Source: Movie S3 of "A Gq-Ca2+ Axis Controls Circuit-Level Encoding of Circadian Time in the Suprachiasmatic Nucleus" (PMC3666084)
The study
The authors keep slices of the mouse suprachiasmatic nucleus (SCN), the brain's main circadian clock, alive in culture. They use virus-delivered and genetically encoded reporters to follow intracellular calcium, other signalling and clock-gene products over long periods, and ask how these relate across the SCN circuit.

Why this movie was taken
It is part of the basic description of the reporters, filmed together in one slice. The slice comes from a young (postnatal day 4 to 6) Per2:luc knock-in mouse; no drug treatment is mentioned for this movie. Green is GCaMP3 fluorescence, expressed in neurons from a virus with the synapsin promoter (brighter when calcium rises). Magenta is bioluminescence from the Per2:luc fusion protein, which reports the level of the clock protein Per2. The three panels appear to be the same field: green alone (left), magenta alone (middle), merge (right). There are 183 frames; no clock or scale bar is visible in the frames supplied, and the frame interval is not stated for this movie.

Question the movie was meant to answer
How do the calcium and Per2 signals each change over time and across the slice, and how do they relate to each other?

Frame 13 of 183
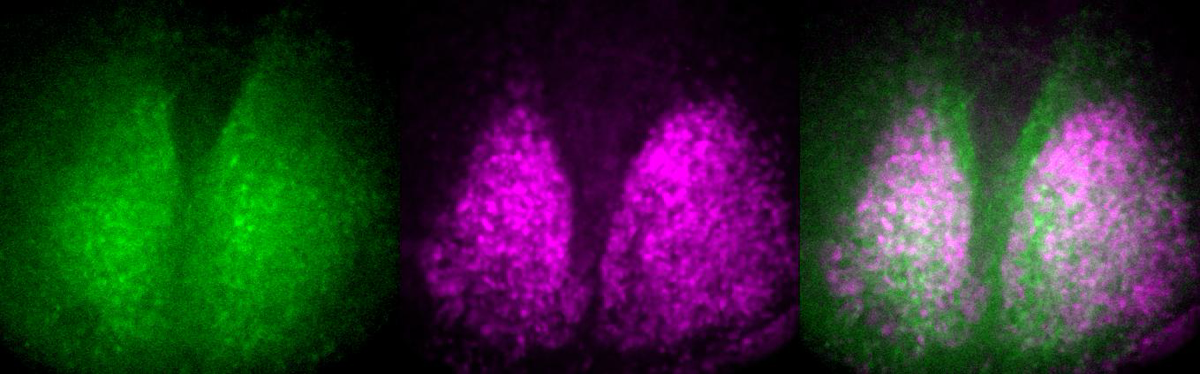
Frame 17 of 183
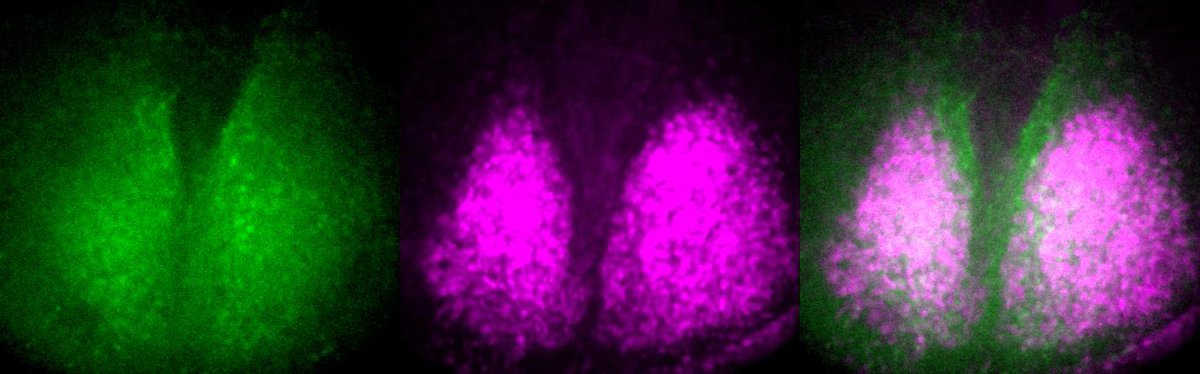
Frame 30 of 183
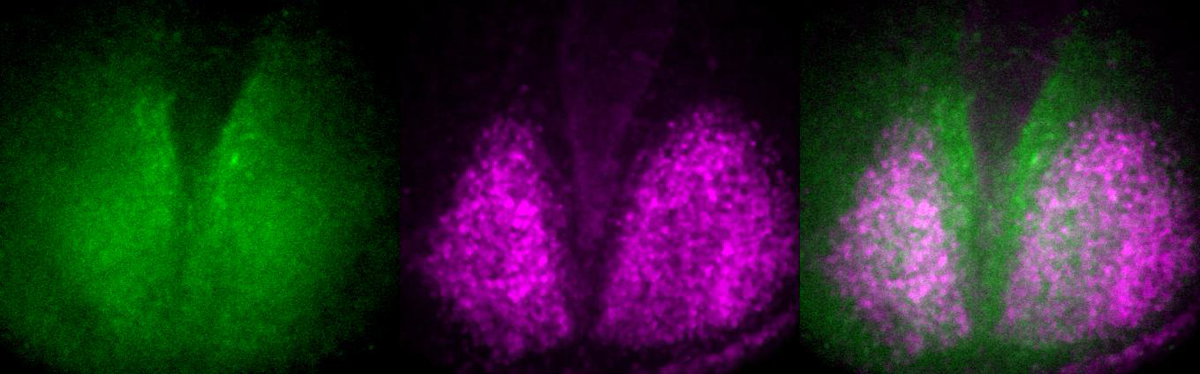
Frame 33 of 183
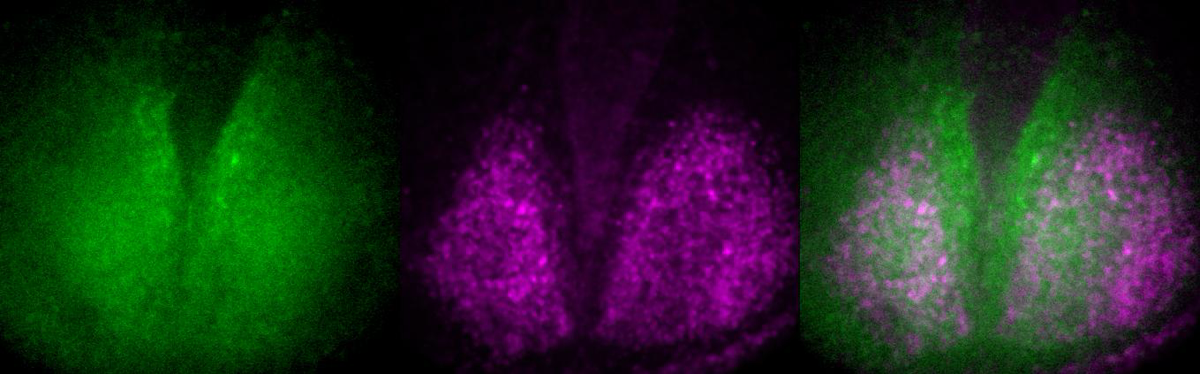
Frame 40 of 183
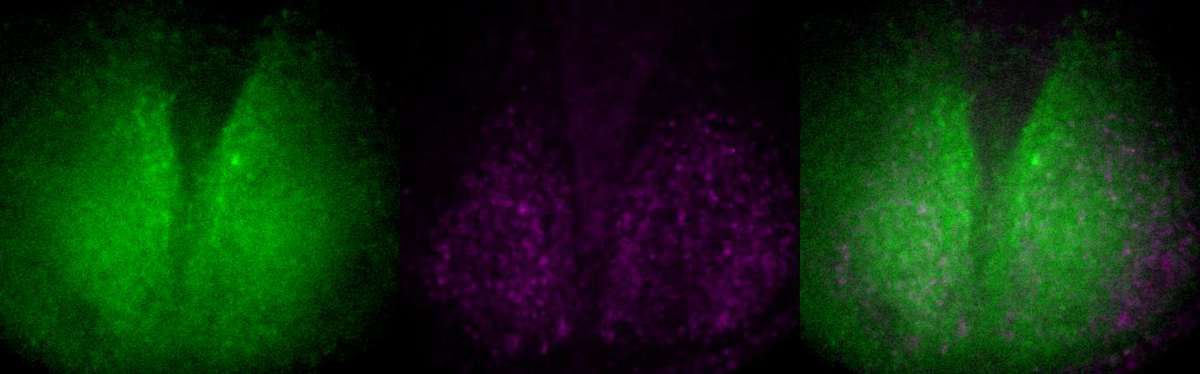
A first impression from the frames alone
The early-calcium band may not be the same cells as the early-PER2 strip. Frames: in the merge a GCaMP3-rich, PER2-poor rim lies between the ventricular cleft and the PER2 cells. It is visible even at frames 13-21 and 60-73, when nearby PER2 is high, and it runs dorsally past the PER2 border. The rim looks wider later, as medial PER2 cells clear. Inference: part of the early marginal calcium signal may come from periventricular neurons or an axon and dendrite plexus outside the PER2-expressing SCN cells. If so, the notes' comparison of 'the same cells' mixes two populations, and the 20-frame marginal lead could be an artefact of this.

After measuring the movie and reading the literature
Bright ventricle rim is not early calcium source
In one cultured slice of the brain's clock, a bright calcium-reporter rim beside the ventricle is real and its dorsal part shows no clock protein Per2 above stray light, but it barely cycles; the earliest calcium rise comes mostly from a neighbouring strip, at the same spots where Per2 also rises first.

What cannot be settled comes first: there is one slice, no staining, and no other supplied movie with both reporters. The tests show shared spots, not proven shared cells.

The bright rim is real. Dorsally, a band about 20 pixels wide beside the ventricle is as bright in GCaMP3 as the neighbouring clock tissue or brighter, while its Per2 signal does not exceed that in the empty cleft. Panels are registered and drift is at most one pixel. The apparent widening is the Per2 wave: medial cells fall first, the border retreats from 0-9 to 33-36 pixels, and it resets each cycle.

The inference from the rim fails. An early-calcium source should rise first, but the dorsal rim swings only 6-10% and peaks with or after deeper tissue. Across two sides, three heights and three cycles, the depths of greatest early calcium and early Per2 agreed within 8 pixels in 17 of 18 cases. In all 12 dorsal and middle cases the rim's early rise was 7-44% of the strip's. Ventrally, 5 of 6 cases had rim values above 60%, but there early Per2 reaches the rim just as strongly, so strip and rim overlap.

Spot by spot, 29 of 38 early-calcium puncta carried strong early Per2, 76% against 34% on average for shifted maps. Ten of the 38 lay within 20 pixels of the cleft, none dorsal; three of these lacked strong early Per2, which leaves room for a small rim contribution. Conversely, 30 of 32 early-Per2 puncta had their calcium peak in the early window, and in 31 calcium preceded Per2, by a median of 14 frames, or 7 hours at the stated 30-minute interval. The fine patterns correlate at 0.49, against at most 0.14 when shifted.

So the early lead at the margin does not need a second population. Its exact size is open. Raw strips show an early shoulder plus a later peak at the core's time, probably scattered light, so raw peak lead is about 0-5 frames and 25%-rise lead 12-14. Haze subtraction was unstable.

The simplest account is that the virus labels tissue or neurites beyond the Per2 territory; what they are is untested. The rim is visible, unremarked, in the Fig. 4F merge, and the paper states that the calcium wave starts dorsomedially beside the ventricle. The nearest study, PMC5562299, found calcium and Per2 sharing the same spatial pattern with a 4-6 h lead; PMC5290527 noted a delayed narrow band at the ventricle. What remains is a caution about drawing regions, of low novelty.

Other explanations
1. First reader's reading, early calcium mainly from a PER2-poor rim: about 5%. Against: rim ratio 0.07-0.44 in 12 of 12 dorsal and middle block-cycles, and co-location above. For a minor contribution: at most 3 of 38 early-calcium puncta lie in the rim without early PER2.
2. Misregistration makes the rim: about 3%. Early maps align to 0-4 px, cell-scale offset 1 px, against a dorsal rim about 20 px wide.
3. Rim is only green haze: about 10%. Against: it is as bright as or brighter than its neighbours, with a sharp cleft edge and bright puncta of nearly constant contrast. For: its small rhythm has core-like timing.
4. Core haze distorts the lead: about 75%, in part. Raw strips have an early shoulder and a second peak at the core's time; peak lead is about 0-5 frames, 25%-rise lead about 12-14.
5. Scaling or background subtraction hides faint rim PER2: about 10%. Rim PER2 is unclipped and no higher than the cleft, but processed images cannot exclude a faint signal.

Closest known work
Nearest: PMC5562299 (opened, passages): GCaMP3 with PER2::LUC in cell-like regions of slices; both follow the same dorsomedial-to-ventrolateral pattern, calcium leads by about 4-6 h fairly uniformly; some dorsomedial cells are antiphase or lagging, and some have two daily calcium peaks. Same: early cells shared by both reporters. Differs: no rim analysis in what I read.
PMC5290527 (opened, passages): GCaMP6s and PER2::LUC in neonatal slices; calcium leads everywhere by about 6 h; a narrow band from the dorsal to the medial border of the third ventricle is relatively delayed in both. Same: non-early band at the ventricle. Differs: no GCaMP-rich, PER2-poor rim described in what I read.
PMC3666084 (source, opened): wave direction and mean lag.
Left as new: only the strip-wise check that the bright rim in this slice does not carry the early signal.

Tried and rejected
Cosine phase maps: misleading near the cleft, where green swing is tiny and double-peaked. Subtracting scaled core haze: lead ranged from 1.3 to 18.7 frames, so no single raw lead is claimed. High-pass bias: one simulation with a true lead of 10 returned 8 frames, so the filter did not inflate the lead there; one geometry only. Singular-vector split: suggestive only. The 2-14 px 'rim' pixels also correlate with early PER2 (r=0.51); this fits ventral overlap but means the rim as a fixed-width band is not free of early PER2 cells. Early-PER2 puncta: 5 of 32 also lie within 20 px of the cleft. First report said five blocks matched within 4 px; the sixth is now included and also matches.

